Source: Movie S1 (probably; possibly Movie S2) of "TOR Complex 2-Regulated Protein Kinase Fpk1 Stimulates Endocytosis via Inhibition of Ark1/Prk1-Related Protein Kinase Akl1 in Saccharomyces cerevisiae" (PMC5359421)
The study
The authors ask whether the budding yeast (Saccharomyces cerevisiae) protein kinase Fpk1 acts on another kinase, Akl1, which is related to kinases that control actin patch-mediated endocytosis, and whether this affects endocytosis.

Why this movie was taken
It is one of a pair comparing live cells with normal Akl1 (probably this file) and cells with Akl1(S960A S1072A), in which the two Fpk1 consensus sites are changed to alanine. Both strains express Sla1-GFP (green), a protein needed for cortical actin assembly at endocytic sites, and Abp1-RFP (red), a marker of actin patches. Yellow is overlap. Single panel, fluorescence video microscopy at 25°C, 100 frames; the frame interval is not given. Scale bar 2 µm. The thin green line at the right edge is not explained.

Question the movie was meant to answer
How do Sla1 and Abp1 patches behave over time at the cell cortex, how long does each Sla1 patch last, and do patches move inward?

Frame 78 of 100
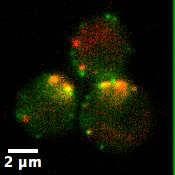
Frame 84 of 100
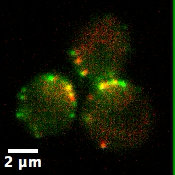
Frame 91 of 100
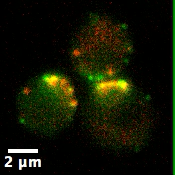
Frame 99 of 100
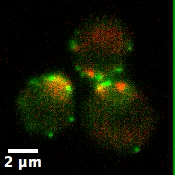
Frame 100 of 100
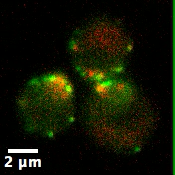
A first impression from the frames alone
A crowded cluster runs one ordered coat-to-actin cycle, like a single oversized site. Seen: this end is bright Sla1 with little Abp1 at 83-85, gains Abp1 by 88-91, is a large intense patch with both markers at 94, is Abp1-dominated at 97, lacks clear Sla1 at 99 and is dim at 100. Established: single patches follow this order. Inference: independently timed overlapping sites should blur the order, so this may be a synchronised group or one large coat. It weakens the notes' simpler reading of unsynchronised sites for this episode, though a few coincident sites could look the same.

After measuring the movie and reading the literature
Crowded neck patches probably only look synchronised
In one episode at a crowded yeast bud neck, a bright cluster shows its coat protein first and actin marker second like a single endocytic site, but several ordinary overlapping sites that happen to start a few frames apart are the likelier cause than one giant site or a coordinated group.

In budding yeast an endocytic site gathers coat protein (Sla1), then actin (Abp1), then moves inward and disappears. The first reader saw a crowded cluster at one end of a bud neck go through this order as a unit and suggested a synchronised group or one very large coat.

The observation holds for this one episode. Sla1 rises from frames 82-84 and peaks at 93; Abp1 is near background at 84-85, passes half height near 89-90, sits at its ceiling to 98 and fades by 100. The display is clipped, so the plateau and blob are partly artefact. The cluster holds about six single patches in each colour, approximately.

What counts against my reading comes first. A cycle this clean and bright is uncommon if sites start independently: 0-6 of 40 simulated necks under the strictest criteria, which the episode meets, against 8-26 of 40 when starts are bunched. The real count is 1 of 2 necks. The episode was picked by eye, and the test that would settle it, resolving the sites, cannot be run on this file.

Three results favour chance overlap. First, independent sites do not blur the order: each keeps the same internal delay, and their sum keeps it too (simulated lag about 2.5 frames, real 3-5). Second, bunched starts should make the neck fluctuate more. The test does detect bunching in simulations (Sla1 SD medians 43-51 against 29-34 for independent), and the two real necks give 22 and 28, with Abp1 at 41 and 50 against 60-69 bunched and 44-57 independent. Third, simultaneous normal sites give Abp1 lasting 4-5 frames even with clipping; the cluster lasts about 11 in the region, though only 6-11 in single edge pixels. Starts must be spread over several frames, so this is not one normally timed site. A slowed large coat remains untested.

In the paired movie a similar episode is visible by eye (frames 47-56), but the strict detector does not find it (0 of 1).

The source paper plots the same order for single patches (Fig 6C), not for neck clusters; its supplement is a sequence alignment. The nearest paper opened excludes necks as too crowded to separate sites (PMC11451990). 

Seen: order, size, duration, clipping. Inferred: several sites, chance coincidence. Untested: the cause of the coincidence. Further limits are an unknown frame interval, 8-bit display data, one focal plane, a home-made simulation, and an episode ending with the movie. Loose local bunching is not excluded.

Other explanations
A. Neighbouring sites loosely bunched by a shared trigger (exocytosis, lipid, cargo): about 15%. For: strict cycle rate 8-26 of 40 in bunched against 0-6 of 40 in independent simulations; lull then burst; similar-looking episode in the paired movie. Against: low fluctuation in 2 of 2 necks; 0 of 1 strict repeats. No trigger was imaged.
B. One oversized coat: about 8%, nearly all of it for a coat with slowed timing. For: compact Abp1 blob at 94-98. Against: Abp1 at least about twice as long as in isolated patches in the disc (some edge pixels only 6 frames), two-lobed early Sla1. Normal timing is disfavoured; slowed timing is not tested.
C. Focus or display artefact as sole cause: about 2%. Red and green change in opposite directions, and the proximal neck differs in the same frames. Clipping does exaggerate the plateau.
D. Actin or vesicle clump after internalisation: about 5%. Against: Sla1 leaves first and Abp1 is nearly gone at frame 100, as in normal patches; the movie then ends.

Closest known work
Nearest: PMC11451990 (opened, passages), budding-yeast kymographs; excludes necks 'because the CME sites at the neck regions are too crowded to allow individual CME sites to be identified', and reports regular Sla1 lifetimes (CV near 20%). Same: unresolved crowded neck sites and regular timing. Left as new: only that one such cluster passes through an ordered cycle, which ordinary summation allows.
PMC4985162 (opened, passages): exocytic sites and actin patches relocate together, finally to the neck, and Sec4 promotes patch assembly; a possible shared trigger, no group cycle in the passages read.
PMC6078453 (opened, passages): Akl1, Pan1 and Abp1 kymographs; single-patch order; no neck clusters in the passages.
PMC4775215 (opened, passages): abnormal actin clumps in pan1-18TA; mutant structures.
PMC6086932, PMC5559269 (openings only): single-site organisation and actin onset.
No synchronised group of sites in normal yeast was found in 8 searches.

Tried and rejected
Single normal-timed oversized site: disfavoured, because clipping alone does not stretch Abp1 to 11 frames. Excess fluctuation as a sign of bunching: not found, with a positive control. Bleed-through and focus shift: not supported. First absolute-threshold test missed the real episode and was replaced by detectors that find it. Earlier loose rates (37-87% of simulated necks at 0.8-2.0 patches/frame, 13% at 2.4) and middle-strictness rates (5-18%) are not relied on, since the episode meets the strictest thresholds. Cluster centroid motion not used; clipping and neighbours bias it.

